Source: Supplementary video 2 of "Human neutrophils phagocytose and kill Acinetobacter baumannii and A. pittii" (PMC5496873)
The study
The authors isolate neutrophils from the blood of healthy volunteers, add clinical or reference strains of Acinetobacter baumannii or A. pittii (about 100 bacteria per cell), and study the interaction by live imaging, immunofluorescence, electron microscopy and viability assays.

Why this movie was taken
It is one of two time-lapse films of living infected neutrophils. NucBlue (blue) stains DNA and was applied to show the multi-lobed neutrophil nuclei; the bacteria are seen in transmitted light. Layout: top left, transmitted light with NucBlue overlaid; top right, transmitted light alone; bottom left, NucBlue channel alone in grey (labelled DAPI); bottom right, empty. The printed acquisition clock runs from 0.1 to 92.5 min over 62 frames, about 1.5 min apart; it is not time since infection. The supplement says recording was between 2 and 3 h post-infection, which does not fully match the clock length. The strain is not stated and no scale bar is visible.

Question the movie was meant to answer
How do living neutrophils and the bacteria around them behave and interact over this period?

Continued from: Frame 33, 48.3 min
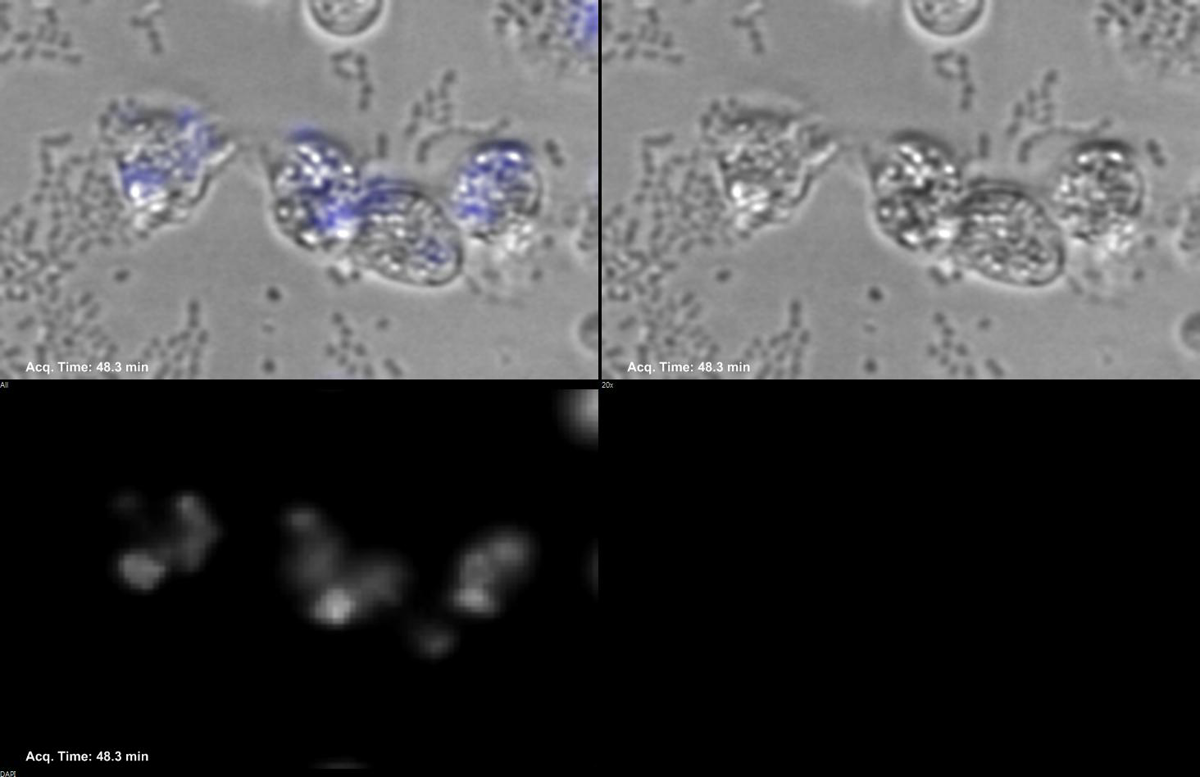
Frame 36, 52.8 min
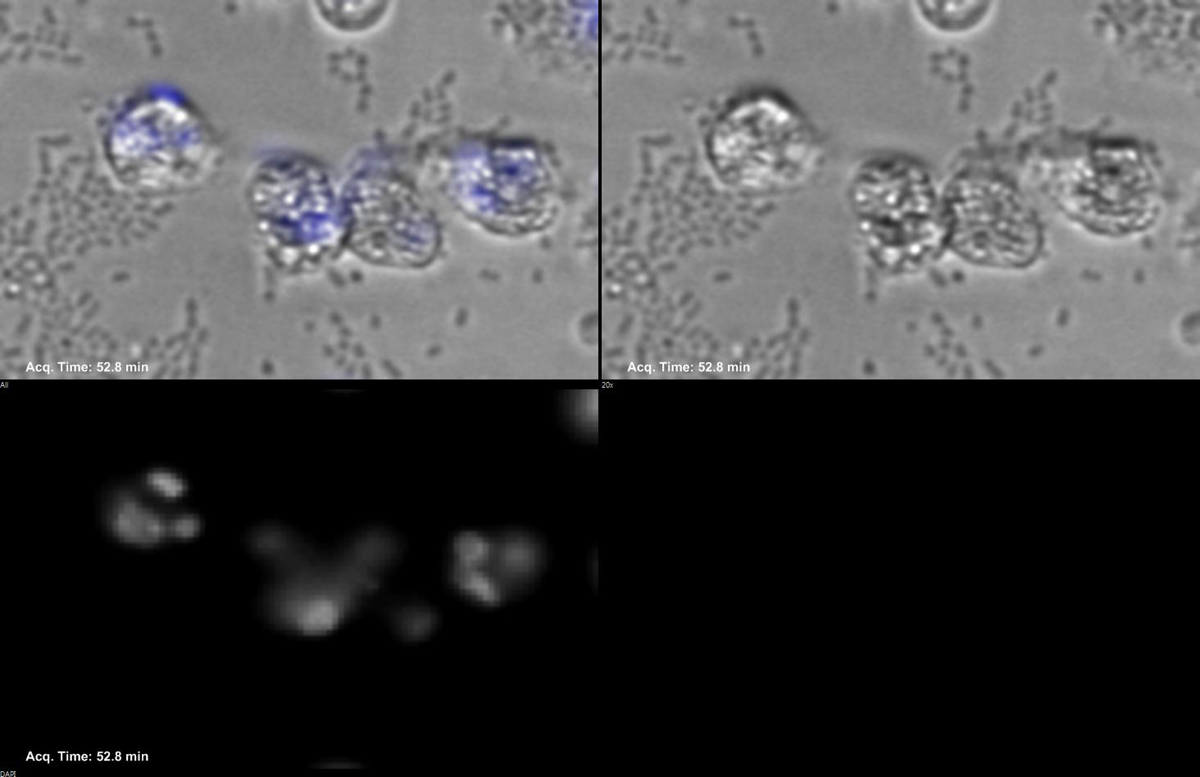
The neutrophils reverse their fronts within minutes, and a withdrawing cell can leave bacteria behind. The left cell pulls in its pleated process by about 51 min and rounds up by 52.8 min, its near edge retreating from the bacterial group. Rods are visible where that edge had been, which supports covering or close contact without complete uptake. Its two nuclear masses first form a curved chain, then separate into more distinct lobes, probably because cortical contraction repacks a flexibly linked nucleus.

The middle right cell loses its lower ruffle, forms a refractile fold facing the newcomer by 51.3 min, then spreads a granular process over the curved bacterial chain. This second attempt hides the chain, but engulfment is again unproven.

The lower cell draws in its front toward the left cell and rounds up; the newcomer stays beside it, so the pair's approach has stalled. Their NucBlue looks softer, but focus or overlap explains this better than NET release, since both cells keep clear outlines.

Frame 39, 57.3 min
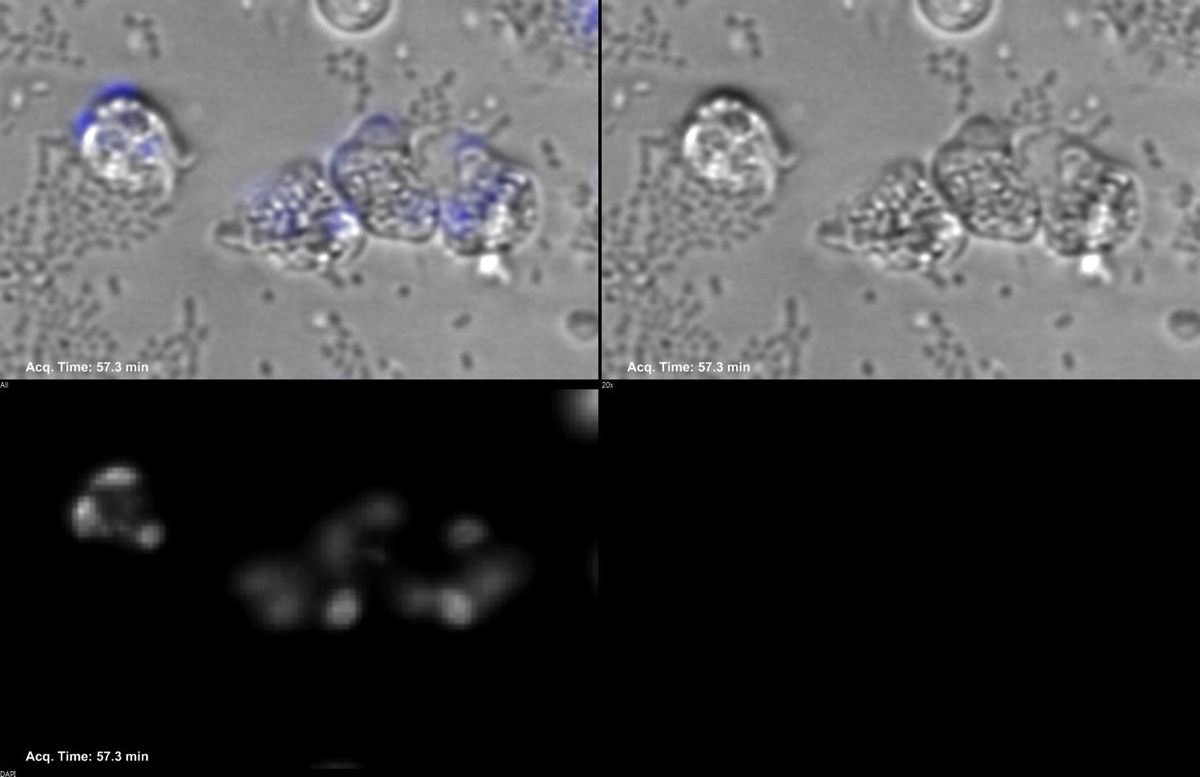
The neutrophils go on making and losing contacts, and most rods stay outside them. By 54.3 min the left and lower cells reach toward each other with thin processes. By 55.8 min both have withdrawn, and the left cell backs away over the edge of its bacterial group. Its NucBlue lobes form a ring around a granular centre, with faint signal between them. Contraction or crowding by granules and vacuoles could push them outward; thin chromatin links probably keep them joined.

The middle right cell draws back from the curved bacterial chain by 54.3 min and the chain is visible again, so its second sweep did not clear it either. It then spreads against the newcomer by 55.8 min, making a touching trio. An intensely refractile knob at its lower edge at 57.3 min could be a bleb, fold or attached debris.

The newcomer pushes out a smooth dome that a nuclear lobe enters, while the lower cell sends out a new blunt process. Their softened NucBlue resolves into separate lobes, supporting focus or overlap over NET release.

The bacteria meanwhile divide in place: the free colony that held two rods at the start now has about eight, all still side by side, which settling from the medium would not produce.

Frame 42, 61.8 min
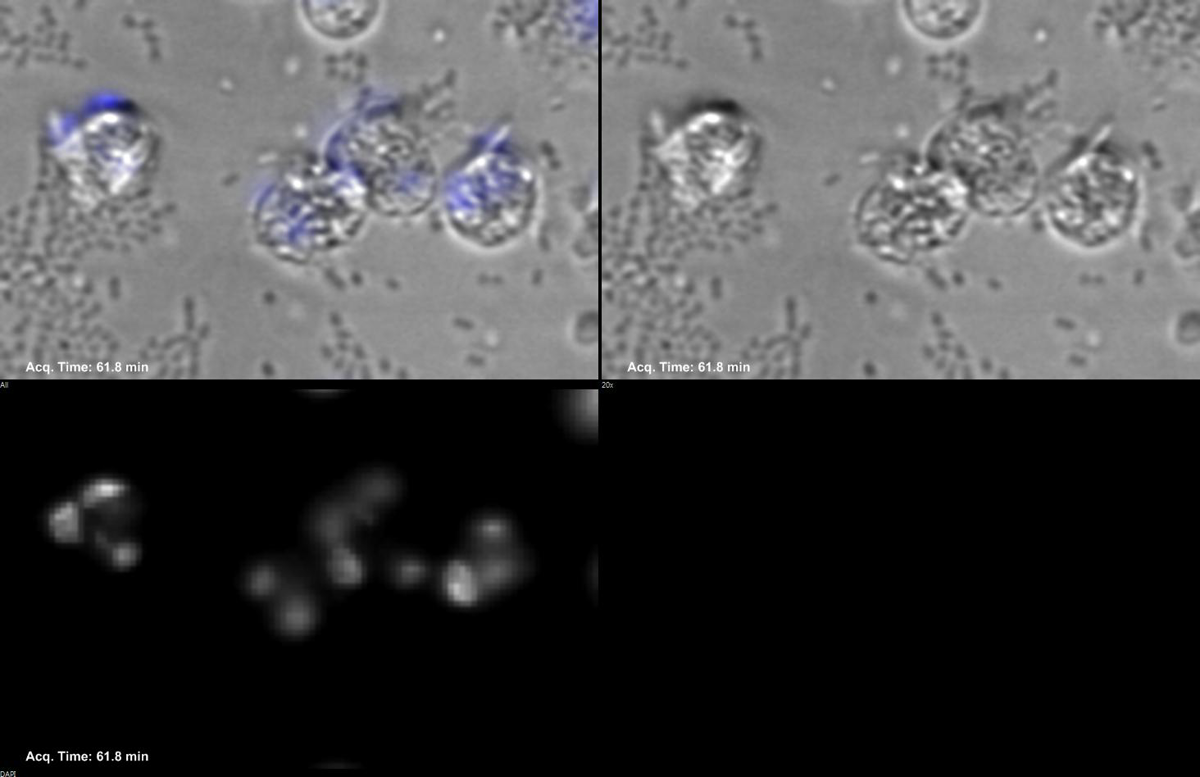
The neutrophils break up their trio, showing that their contacts are no more lasting than their fronts. The middle right cell pulls in and rounds up. A refractile strand or fold spans the narrowing gap to the newcomer at 60.3 min, and by 61.8 min the two bodies are separate. This looks like adhesion giving way as the cortex contracts. One NucBlue lobe stays in the newcomer's near end, so it belongs to that cell. The middle right cell's bright knob is gone by 58.8 min, which fits a brief bleb or fold, or debris that came loose.

The newcomer makes the most direct move on bacteria so far: from 58.8 min a thin sheet spreads onto the cluster of about ten rods beyond its upper edge, and by 61.8 min the nearer rods are faint or lost beneath it. This could be the start of engulfment, but covered rods may still lie outside the cell. The lower cell loses its blunt process by 61.8 min and rounds up, still touching the newcomer; rods along its lower margin stay in place.

The left cell spreads, rounds, then ruffles back over its bacterial group's edge, and one lobe shifts into the leading side. Many rods remain outside, and chromatin is still lobed, without NET-like spread.

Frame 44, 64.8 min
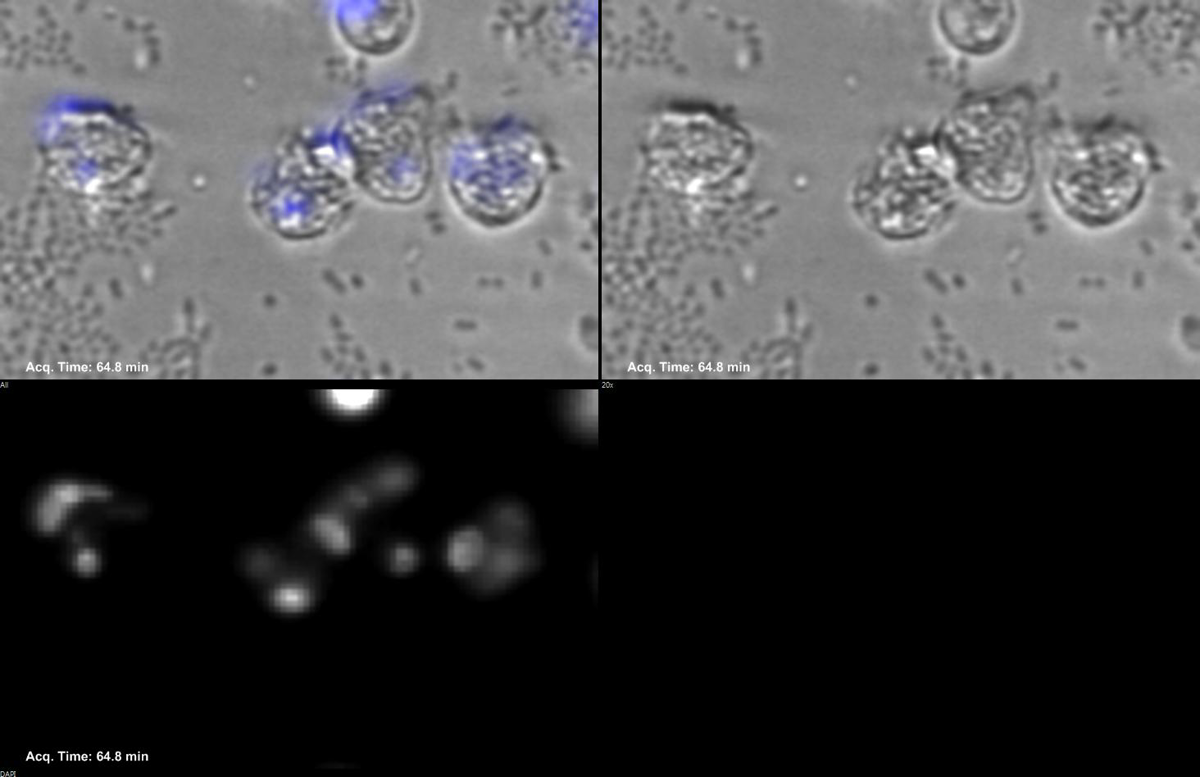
The neutrophils are still alternating between spreading and contraction, while the newcomer commits to a front. It broadens across the rod cluster at its upper edge, and by 64.8 min most of the ten or so rods have gone from view, leaving one upright pair at the sheet's rim. This is a strong candidate for uptake, though rods trapped underneath would look the same. Its dim NucBlue lobes straighten along the direction of spreading, probably drawn out by the front. A brighter lobe at the near end of this row is the lower cell's rear lobe, pressed against the contact, so the row crosses two cells.

The lower cell becomes angular at 63.3 min, with a fine strand reaching toward nearby rods, then rounds up and leaves them in place. The left cell pushes a thin process into its bacterial group and withdraws most of it within 1.5 min. The middle right cell spreads back to the newcomer's margin, then rounds and separates again.

The smooth, round cell that touched the middle right neutrophil at 33.3 min shifts further into view, exposing its intensely NucBlue-bright chromatin. It has stayed within about a cell width at the field's edge since about 35 min without a front, so it is probably loosely attached rather than passing by. The crawling neutrophils' chromatin remains lobed.

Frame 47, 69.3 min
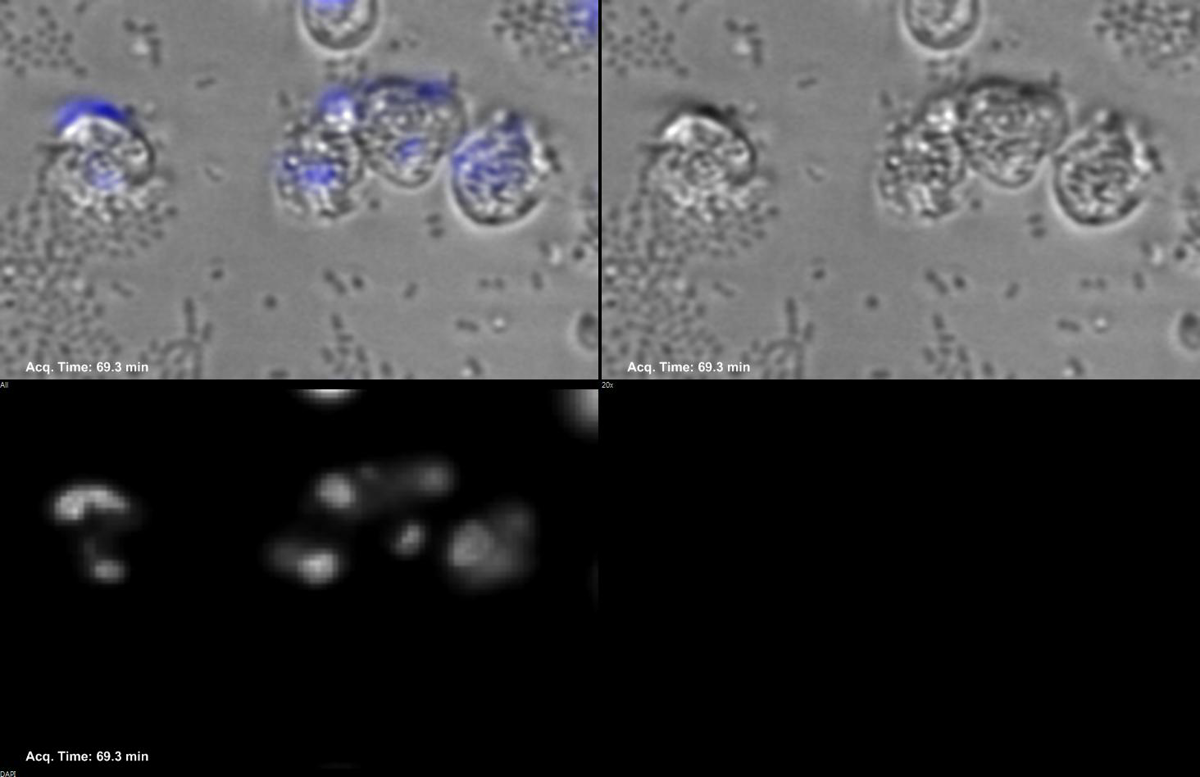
The newcomer follows through on its front and spreads into a broad cell along its upper edge, lying over the place where the rod cluster had been. At 66.3 min no rods show in the strip beside its rounded margin where part of the cluster had lain, which adds to the case for uptake; only the upright pair is left at its rim. It meets the middle right neutrophil by 67.8 min, when that cell pulls in a pointed process and shifts toward it; the trio is in contact again, so these cells separate and rejoin readily. The newcomer's dim lobes swing level with its new long axis, and the lower cell's bright rear lobe stays pressed to their contact, separated from them by only faint signal. Confined lobes argue against NET release.

The lower cell puts out short processes at its lower margin, then becomes flatter and more granular by 69.3 min as its lobes shift toward its centre. The left cell edges over its bacterial group while its crescent nucleus stays on the opposite side, beside a new refractile fold, and its small lobe moves toward the rods. Many rods remain outside it, with uptake there unproven.

The smooth, NucBlue-bright cell shifts out, then partly back in without a front, as a loosely held cell would.

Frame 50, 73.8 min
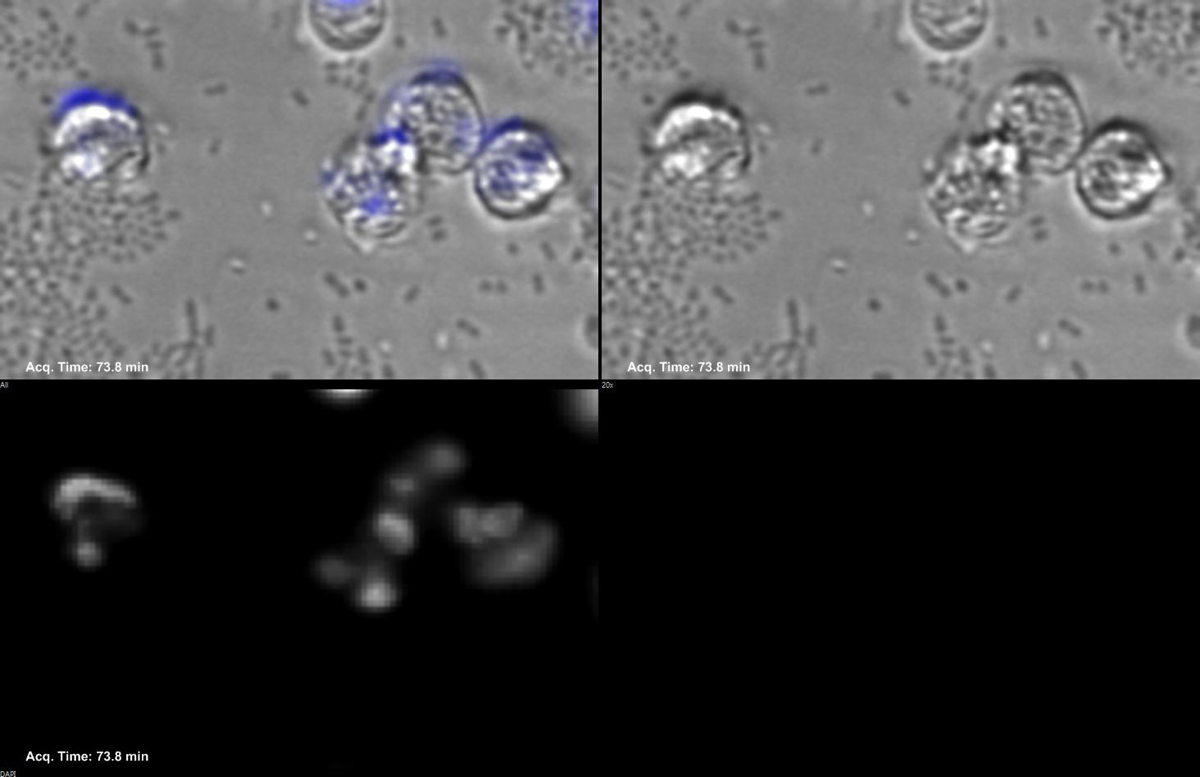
The neutrophils are shifting together and pulling off some of the bacteria they had covered. The left cell retracts the edge lying over its group by 70.8 min and ends rounder, with exposed rods at its border. Its crescent nucleus stays on the opposite side. The newcomer narrows and moves toward the middle right cell by 73.8 min, uncovering the end of a small colony beside its former margin. The cluster of about ten rods it spread over from 58.8 min does not reappear; the cell now sits on that place, and the last pair at its rim has gone too. It has either taken these rods up or still covers them.

The lower cell makes the clearest advance: ruffles at its free lower edge precede a shift of about half a cell width while nearby rods stay put. Its contact with the newcomer persists, so crawling and mutual pulling could both contribute. Its bright rear lobe stays in that contact as the row of lobes across the two cells swings steeper.

The newcomer's near-end lobe now lies against a lobe of the middle right cell, so the two are hard to tell apart there. The middle right cell sends up a brief spike at 70.8 min, then rounds. Chromatin stays confined, without NET-like spread.

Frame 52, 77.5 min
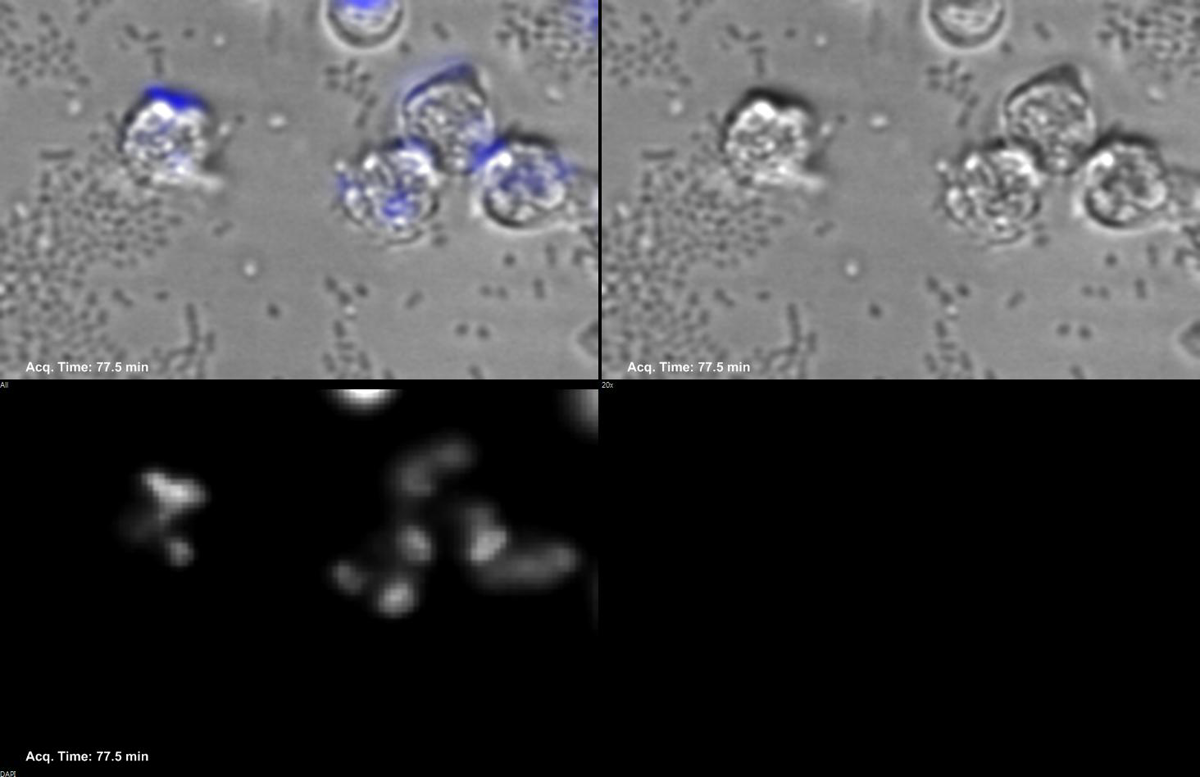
The left neutrophil now makes its fastest advance for some time, leaving its bacterial group for the trio. It ruffles almost in place until 75.3 min, then travels over half a cell width by 77.5 min, while the rods stay put. Rods are visible where it lay, so it again left bacteria uncollected. Its crescent nucleus first parts into separate masses, then gathers into a bent shape, as expected of linked lobes repacked by contraction. A hazy process now sits at its lower edge, either a front or a trailing attachment.

The middle right cell spreads a thin sheet away from the trio; one NucBlue mass stretches toward it while another gathers at the newcomer contact, probably because adhesion and protrusion pull opposite ways.

The lower cell rounds toward the newcomer, and the bright lobe at their border moves with it, leaving a gap before the newcomer's dimmer lobes. The newcomer still sits where the rod cluster had been, and no rods have reappeared at its edges there. Chromatin stays confined.

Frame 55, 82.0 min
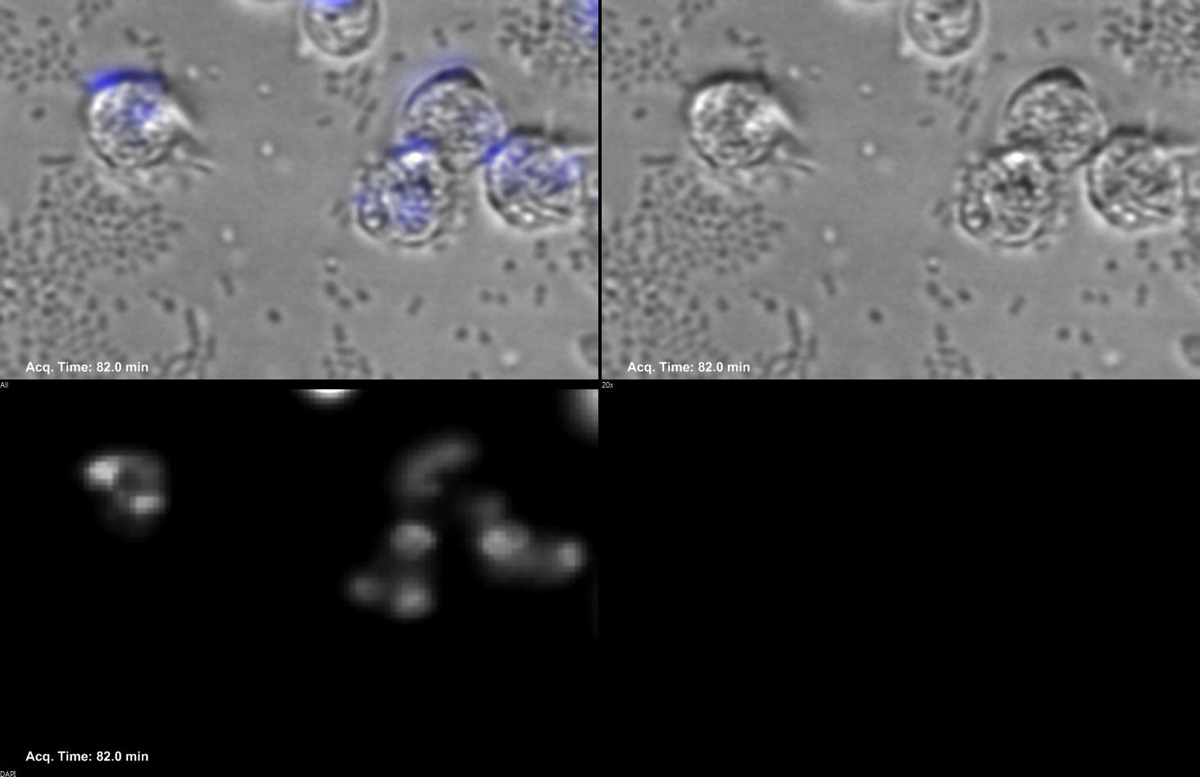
The left neutrophil turns back, so I was too quick to say at 77.5 min that it was leaving its bacteria for the trio. It loses its hazy process and rounds up by 80.5 min, then shifts about a third of a cell width away from the trio by 82.0 min. Fine strands now lie on the side facing the trio, probably retraction fibres, although new protrusions are possible. Its NucBlue lobes rearrange from a bar with a side lobe into a bent loop, consistent with flexible links. The packed rods beside it remain uncollected.

The middle right cell separates from the newcomer by 79.0 min, shows a transient refractile fold at its near edge, then regains contact. The brighter border lobe travels with it while a dimmer one stays in the newcomer, so that border held one lobe from each cell.

The lower cell becomes lumpier, with one lobe in a rounded side bulge, perhaps a bleb. Chromatin stays confined, without NET-like spread.

